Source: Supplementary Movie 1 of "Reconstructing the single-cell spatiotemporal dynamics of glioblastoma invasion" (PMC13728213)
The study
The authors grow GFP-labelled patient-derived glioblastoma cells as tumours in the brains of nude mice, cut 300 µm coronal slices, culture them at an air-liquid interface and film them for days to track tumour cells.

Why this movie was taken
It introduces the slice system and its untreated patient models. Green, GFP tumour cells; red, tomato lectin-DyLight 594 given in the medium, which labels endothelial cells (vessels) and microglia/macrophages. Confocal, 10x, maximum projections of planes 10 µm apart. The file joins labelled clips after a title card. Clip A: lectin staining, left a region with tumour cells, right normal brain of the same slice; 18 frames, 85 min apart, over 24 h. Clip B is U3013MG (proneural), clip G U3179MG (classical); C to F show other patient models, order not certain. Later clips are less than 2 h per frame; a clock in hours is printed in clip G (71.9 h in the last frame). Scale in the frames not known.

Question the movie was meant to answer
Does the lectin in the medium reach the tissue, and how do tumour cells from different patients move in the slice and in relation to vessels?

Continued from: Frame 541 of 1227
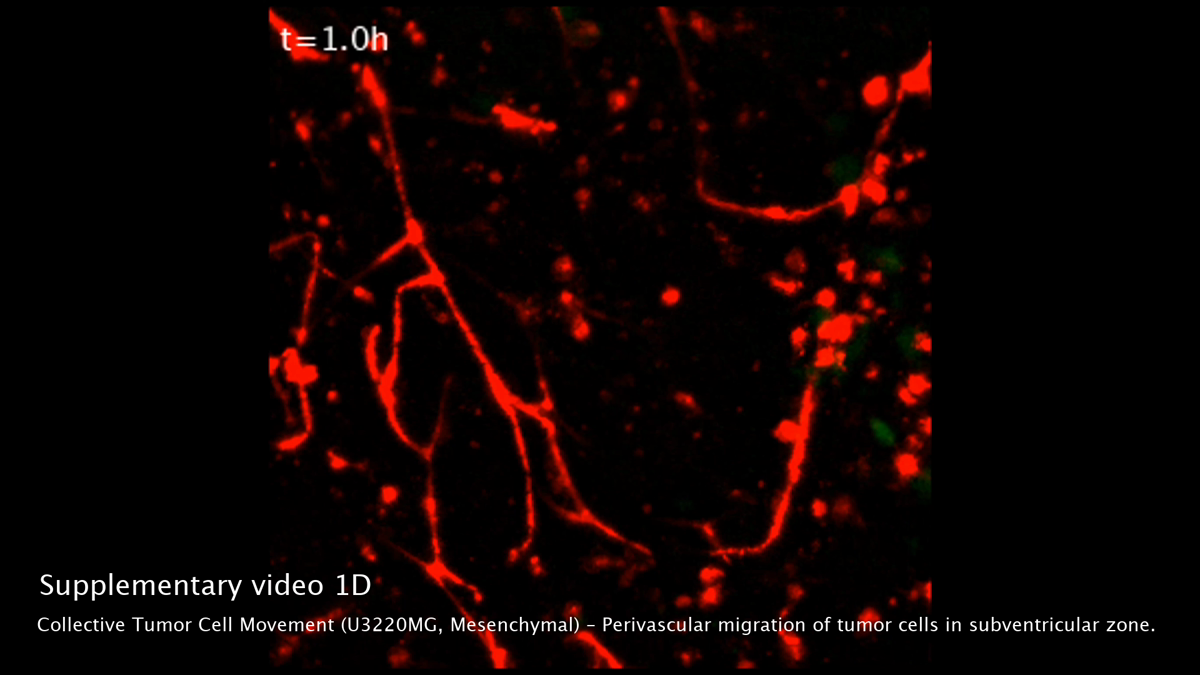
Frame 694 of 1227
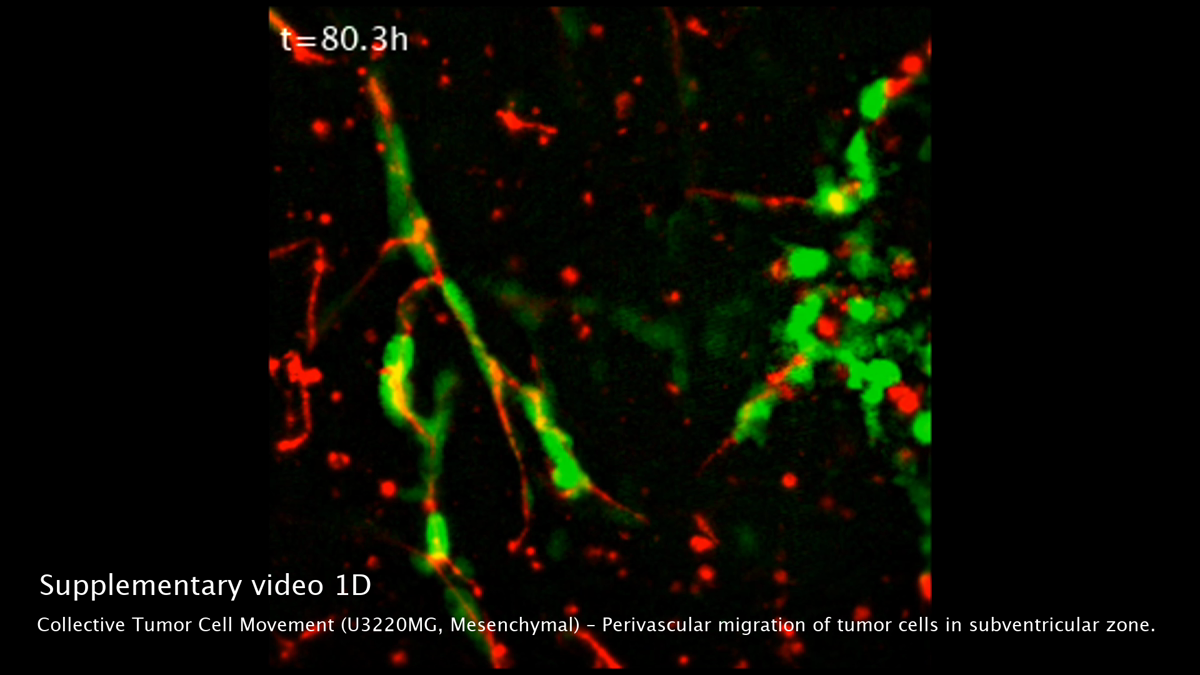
The U3220MG cells have colonised both sides of this vessel network, but not by one front sweeping across as I predicted. On the branched network, GFP appears on the lower branches by 10–15 h and climbs the side loop by 28.8 h. By 30.9 h a cell lies on the trunk just below the upper fork, probably arriving from that loop, and it slides down the trunk into a lower branch by 38.1 h. The trunk above the fork is clearly covered by about 59–62 h. Cells thus spread from outside the field and travel both up and down the walls; by 80.3 h bulky groups separate bare lengths.

On the other side, mostly rounded cells build a mass interlocked with lectin-positive bodies, while a few stretch partway down the nearby vessel. Growth there could combine arrival and division; part of the brightening is a display step between 47.4 and 49.4 h, when the background rises too. Cell–cell adhesion or macrophage signals may hold the mass together.

That vessel swings straight between 1.0 and 3.1 h and is parted from its lower connection by 6.2 h, before tumour cells cover it, so endothelial decline or release of tissue tension is likelier than tumour damage.

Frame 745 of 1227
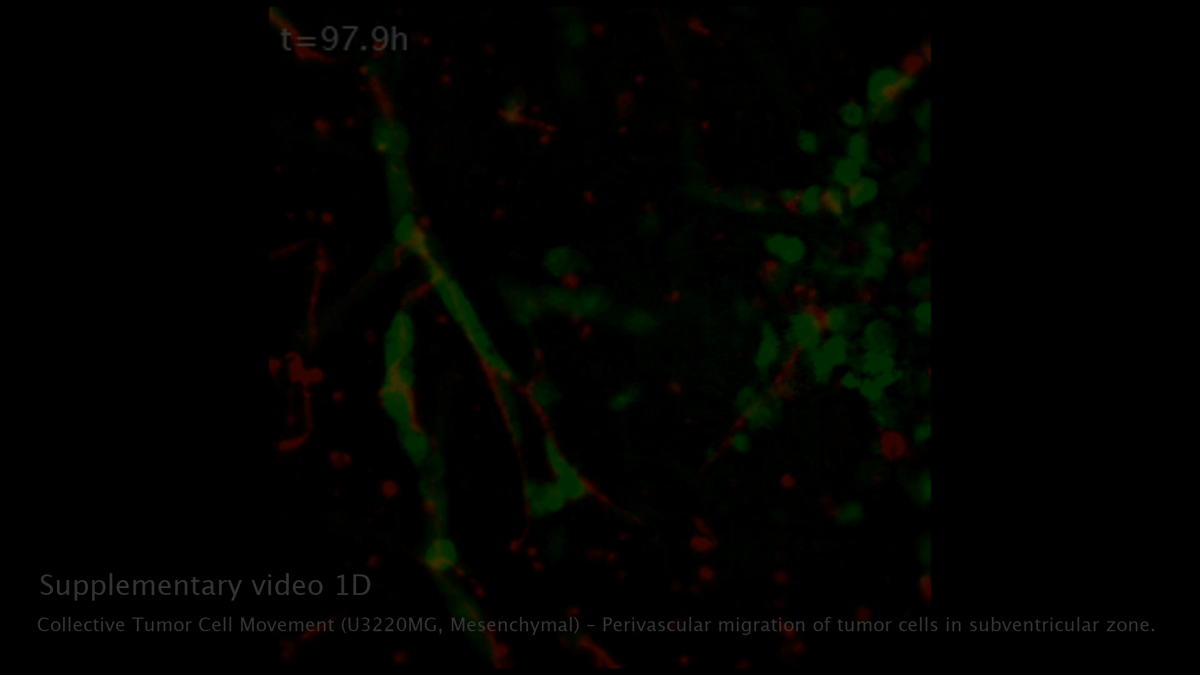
The U3220MG cells keep reshuffling along vessels they already hold, and some now leave the walls. Near the lower end of the trunk, a bulky group moves down the outer branch by 84.5 h. GFP passes onto the neighbouring branch by 89.6 h, and from 92.7 h cells span the gap between the two, so they can probably cross short stretches of neuropil by holding on to neighbours or to both walls. Meanwhile the outer branch kinks sharply at 89.6–92.7 h and is straighter again by 96.8 h, as if cells moving on it push or pull a slack wall. The trunk stretch above loses cover around 90 h and regains it by 96.8 h, as expected if cells travel in groups, though identities are uncertain.

The mass on the other side advances unevenly. Cells spread along its upper vessel from 84.5 h, while those on the lower vessel become rounder and never reach its end, perhaps because grip is poor on that detached vessel. Blurred, elongated GFP between the two networks grows clearer by 92.7 h, and separate cells appear nearby; they may follow an unlabelled deeper vessel or use neuropil. The final dimming is a fade-out.

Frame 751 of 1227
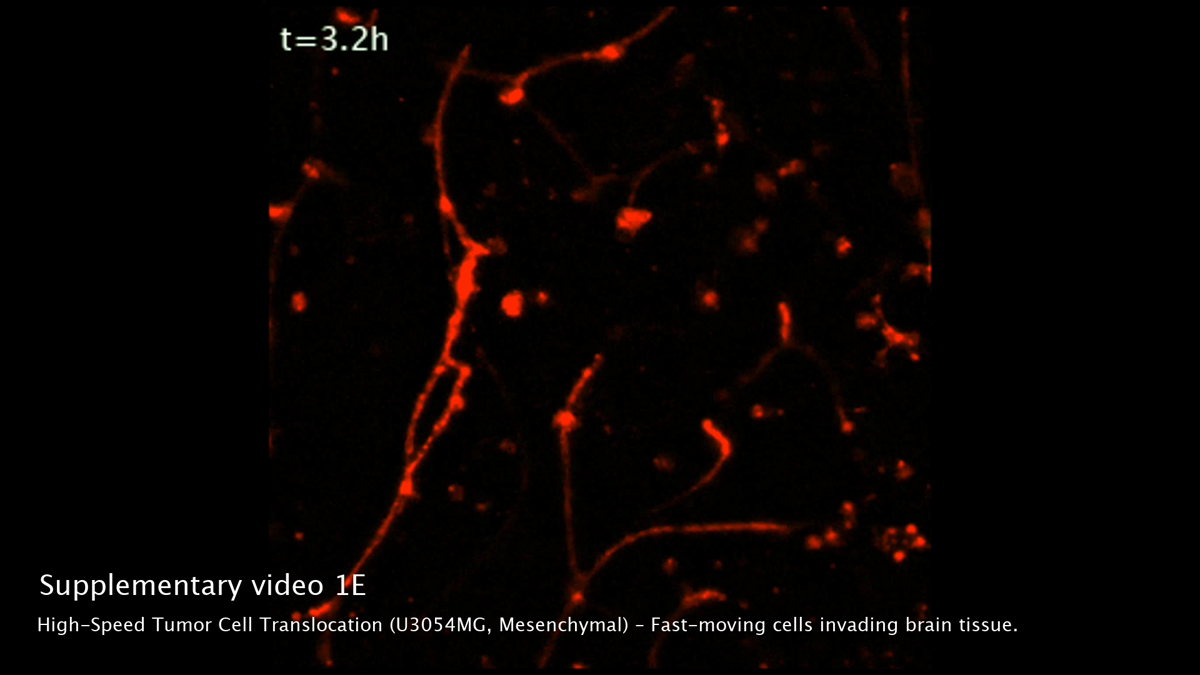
The brain tissue in this new slice still appears free of U3054MG mesenchymal cells at 3.2 h. No GFP cell is visible along the vessels or between them, although dim or deeper cells could be missed. The host is thus seen before invasion: a long branching vessel with a small loop, plus shorter capillary lengths that end abruptly where they were cut, label poorly or leave the imaged planes. Lectin already binds them strongly, probably again from staining before filming.

Rounded lectin-positive bodies sit on vessel walls, some at forks, and in the neuropil, with a cluster at one side; they are probably perivascular macrophages and microglia. Their presence without visible tumour cells suggests that slicing injury or resident cells can account for some of them, so such bodies alone do not report tumour contact.

If these cells are as fast as titled, they should enter from outside and cross within a few frames. Paths that ignore the walls would point to neuropil invasion, unlike the mainly perivascular U3220MG cells.

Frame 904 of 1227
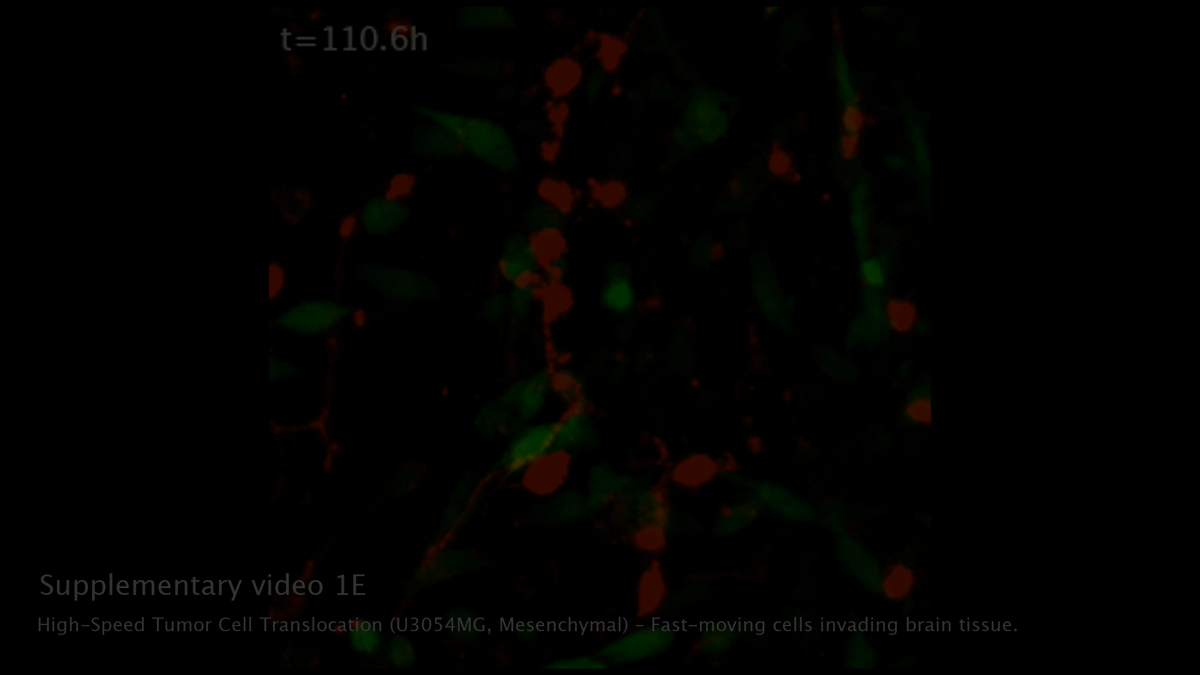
The U3054MG cells invade by mixed routes and end up crowding tissue with no labelled vessel as much as the walls. Single faint cells are inside the field by 23.7 h, and separate GFP objects rise from about three to about a dozen by 60 h and over forty by 95–110 h. Arrival, division and brightening could each add to this. Single cells stop and go: one waits near the same lectin-positive bodies for about 11 h to 42.7 h, then crosses about a fifth of the field by 52.1 h.

Long cells line the faint vessel at one side from 26.9 h. Elsewhere, broad spindles lie between vessels, and at 83.7 h one runs across the long vessel. By then GFP lies no closer to labelled vessels than chance, which favours neuropil migration, probably by actomyosin-driven squeezing, although unlabelled vessels could guide some cells.

The host changes first: lectin-positive bodies double their area by 23.7 h and reach fourfold by 74 h, gathering on the long vessel from 38 h. Its upper half is lost by 66.4 h and its loop by 83.7 h; tumour cells cluster on the remnant from about 88 h. Activated microglia/macrophages taking up lectin and debris would fit, but a few tumour cells were nearby too. The final dimming is a fade-out.

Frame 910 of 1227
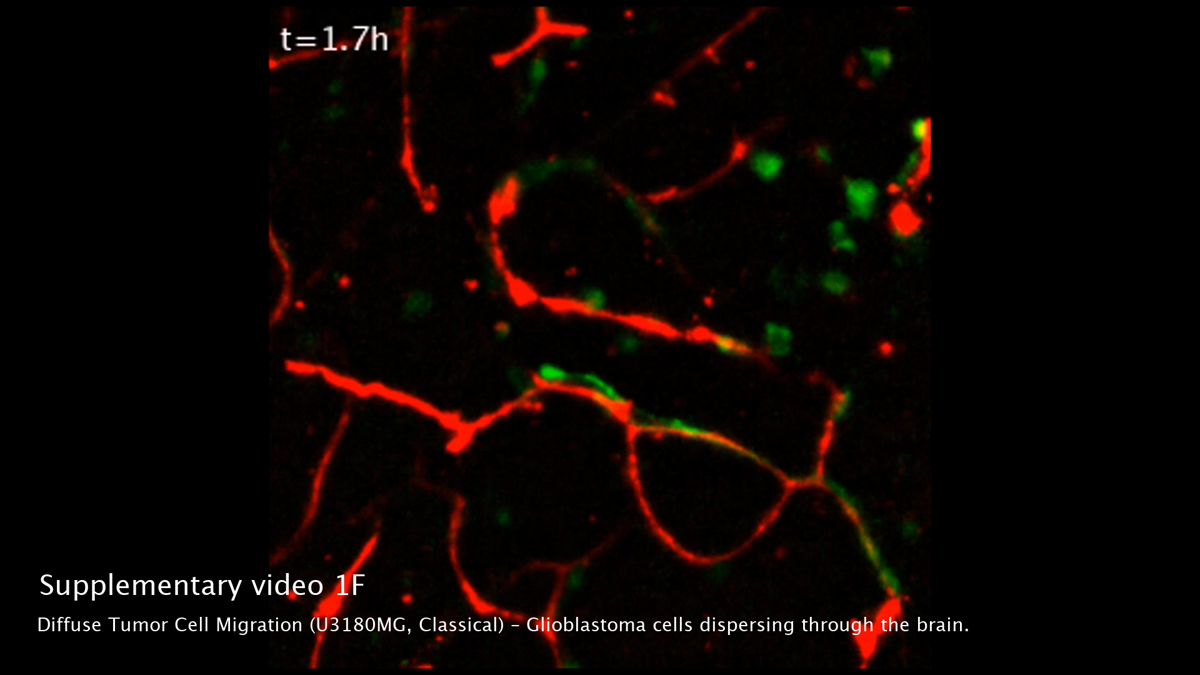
The classical U3180MG cells are already present in two forms at 1.7 h, so this host tissue is seen after invasion has begun. Some are drawn out thinly along the central vessel: they cover its crest, the upper arm of its loop and the branch beyond the fork, while the lower arm and the thick vessel on the other side look bare. Such close matching to the wall suggests adhesion, again probably through integrins. Another thin GFP arc bridges a stretch where lectin is faint, so it may trace a poorly labelled vessel.

The other cells are compact and rounded, several grouped in tissue without a labelled vessel. They could be pausing, dividing, poorly attached or stressed, or be cross-sections of cells on vessels running through the slice.

Few rounded lectin-positive bodies appear, so invasion here does not require heavy macrophage/microglial build-up. If dispersal is truly diffuse, the rounded cells should elongate and leave in different directions; if perivascular, the bare walls should fill.

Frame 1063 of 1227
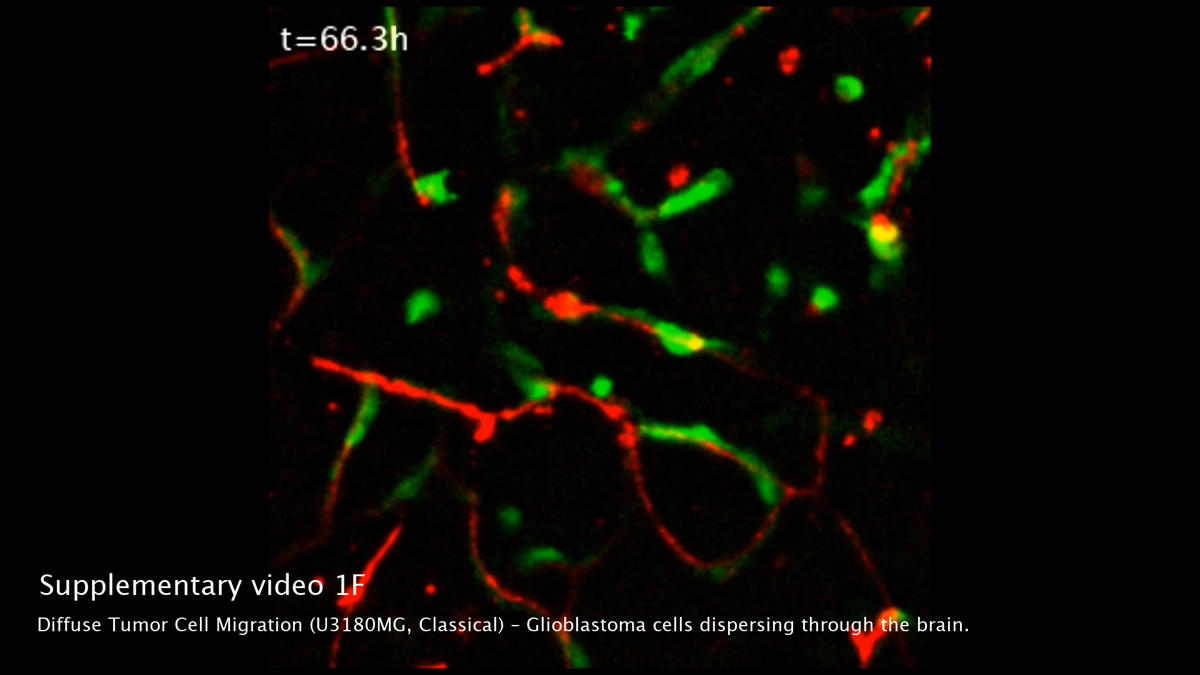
The U3180MG cells disperse widely, but mostly by spreading over many vessels at once, so the bare-wall prediction is largely met. Elongated cells now lie on the upper diagonal capillary, the long vessel above the loop and the left-hand branches. Movement can be directed: the cell on the branch beyond the loop contracts toward the fork, sits on it at 12.8 h and joins the upper arm by 14–17 h, leaving that branch bare. The lower arm stays bare until about 62.9 h, when GFP from the upper arm turns round the fork into its near end. On the crest, cover splits by 37.4 h into a cell that moves off, a small round body and a remnant at the fork; division, retraction or fragmentation could each do this.

Rounded cells differ in fate. One beside the faint upper capillary elongates along it from about 40–43 h, while others stay compact through 66.3 h, too long for mitosis; they could be poorly attached, stressed or seen end-on.

That capillary's lectin fragments and largely disappears, yet GFP cells keep its Y-shaped layout. They may be gripping leftover basement membrane, which can outlast endothelium in other systems. Some apparently vessel-free cells, here and in U3054MG, could therefore be following hidden tracks.

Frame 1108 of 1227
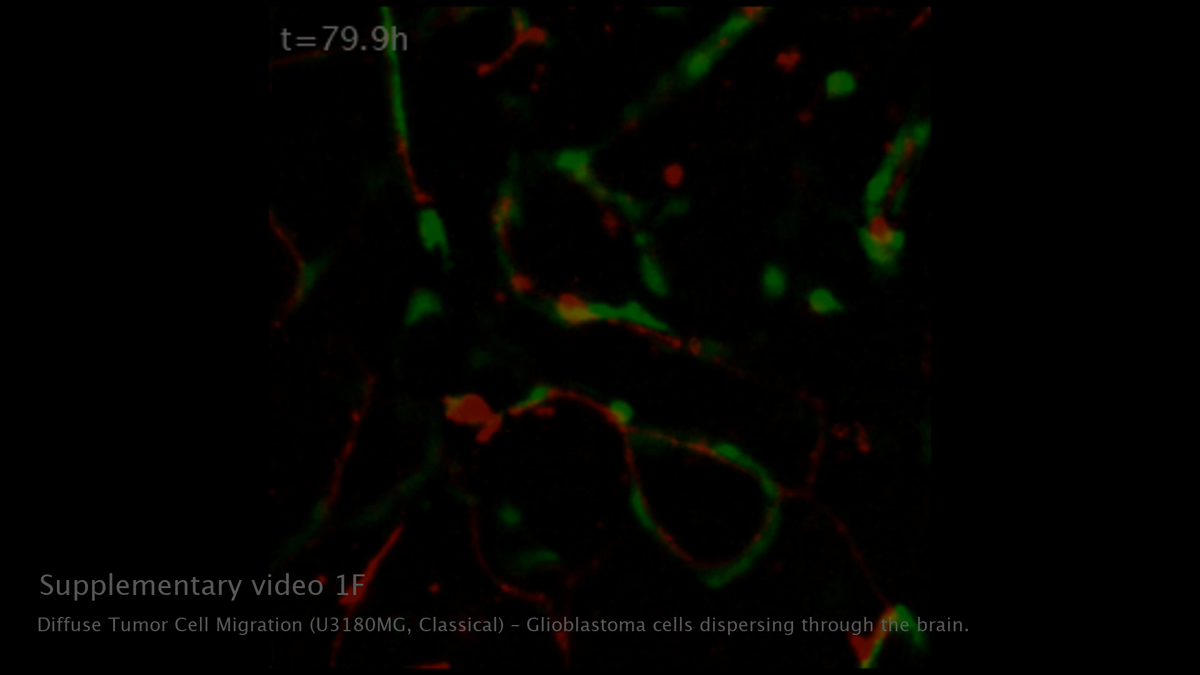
The host scaffold gives way in one place while the U3180MG cells keep redistributing over what remains. The thick left-hand vessel begins to slip at its far end by 71.4 h, and by 73.1 h it has shortened into a lectin-positive clump at the fork. So sudden a collapse fits recoil of a wall under tension, after rupture or loss of anchorage, better than gradual fading of label. The tumour cell on the neighbouring side branch moves down it, away from that junction, though it need not be responding.

The loop's lower arm, entered only at one end at 66.3 h, now fills: GFP advances from that fork end through the bottom of the arm by about 73 h and appears at the other end by about 75 h, so the earlier uneven choice was partly a matter of time. On the vessel above, a cell retreats toward a lectin-positive body, another two-way move. The small round body beside the crest touches the wall again by 79.0 h but stays round. Another cell leaves a vessel's end and sends thin processes into unlabelled tissue, probably probing for grip in neuropil or on hidden matrix. The final dimming is a fade-out.

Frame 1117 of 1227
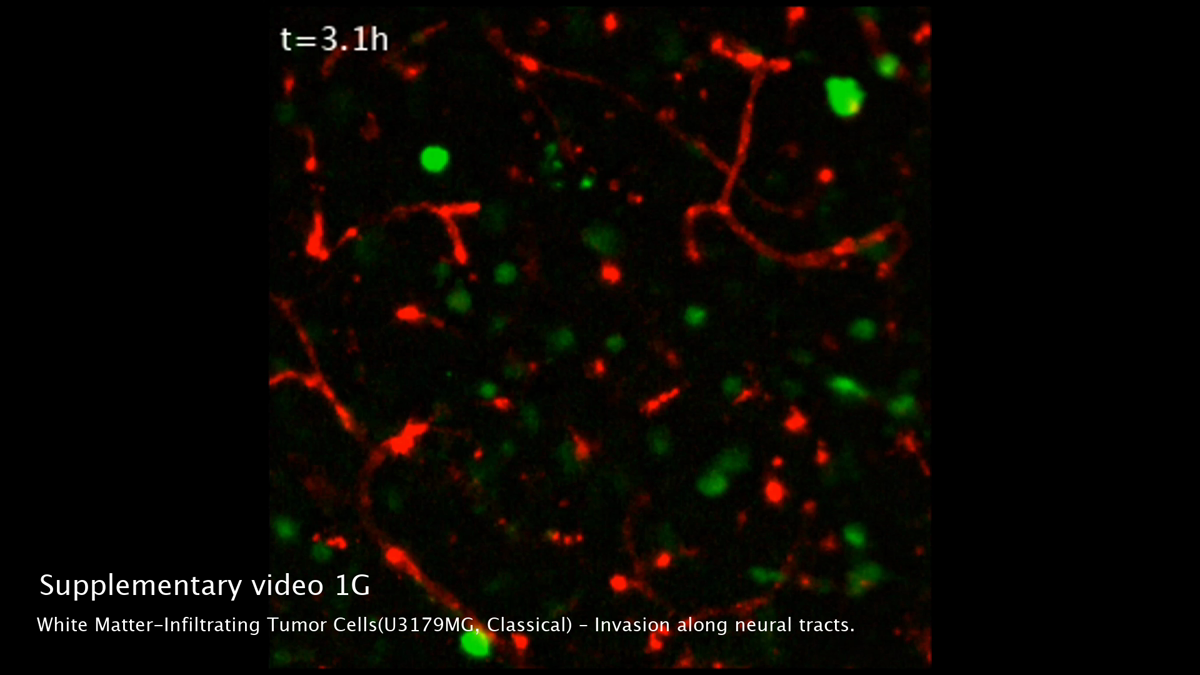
The classical U3179MG cells have already infiltrated this host tissue by 3.1 h, but as scattered single cells largely detached from the labelled vessels. Most are rounded and lie in the gaps, while long vessel stretches stay bare; one bright cell touches the lower end of the left-hand vessel. This contrasts with the wall-hugging U3180MG cells, so vessel use is not a fixed trait of classical tumours.

White-matter invasion would fit, but axons and myelin are unlabelled, so the tract comes only from the title. The round outlines could be cells resting after slicing, or spindles seen end-on along fibres crossing the slice. A few cells near one side are slightly elongated. A cluster of small GFP specks may be fragments of a dying cell.

Many compact lectin-positive bodies, probably microglia/macrophages, lie among them. If tracts guide these cells, they should elongate along a shared axis that ignores the vessels.

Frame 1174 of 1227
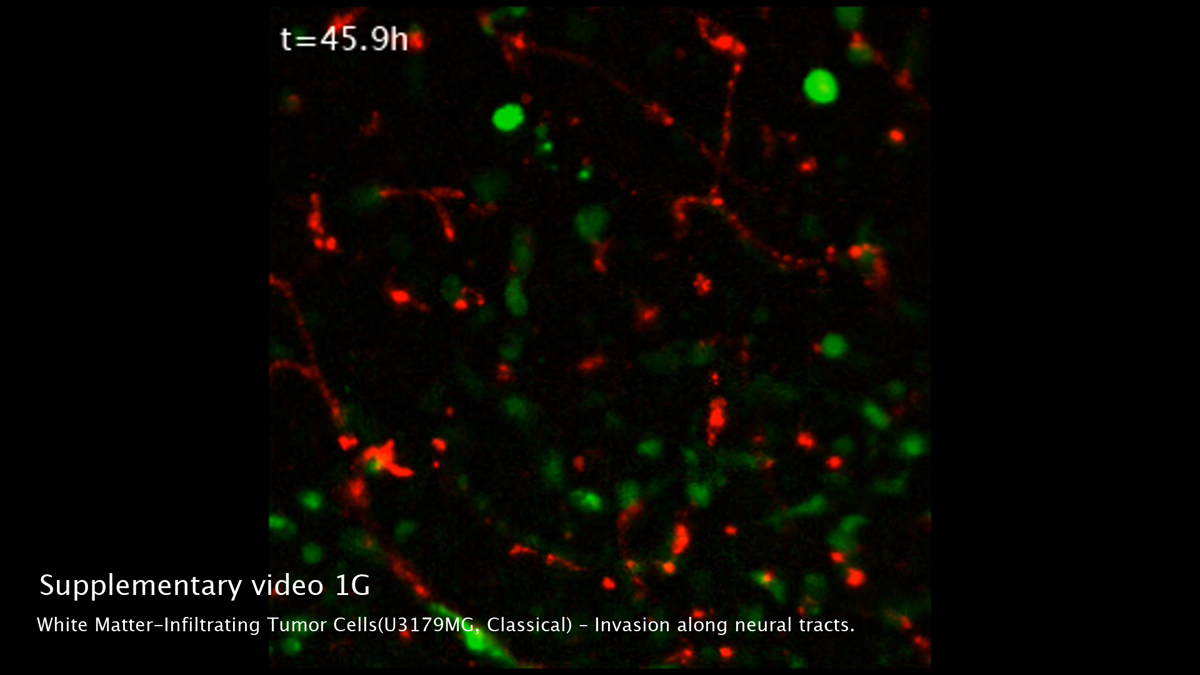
The U3179MG cells remain mostly rounded and off the labelled vessels to 45.9 h, with a few beginning to stretch, so the tract reading gains only weak support. Elongated objects stay at about one in eight, well below the vessel-following clips, and the outlined vessels carry almost no GFP, less than chance would give. Between the left-hand vessels and the central tissue, one cell stretches by 22.9 h and others line up end to end with it by 39.8 h. A hidden fibre bundle could guide them, but so could an unlabelled vessel, or division. In the crowded lower region, a chain of stretched cells forms from about 26 h, while others point in several directions, so the single shared axis I predicted is not met; crossing fibres might explain this.

One clear vessel user stands out: the bright cell on the left-hand vessel sends out a tail from about 15 h and is a long spindle along the wall by 41.3 h. Another bright cell stays round and still to 32.1 h, tapers as it sets off, moves about three of its own diameters and is nearly round by 45.9 h, so long rest does not mean lost motility.

Vessel lectin thins and beads while lectin-positive bodies shift and change shape, probably as mobile microglia/macrophages. Some of the GFP specks persist, so any debris is cleared slowly.

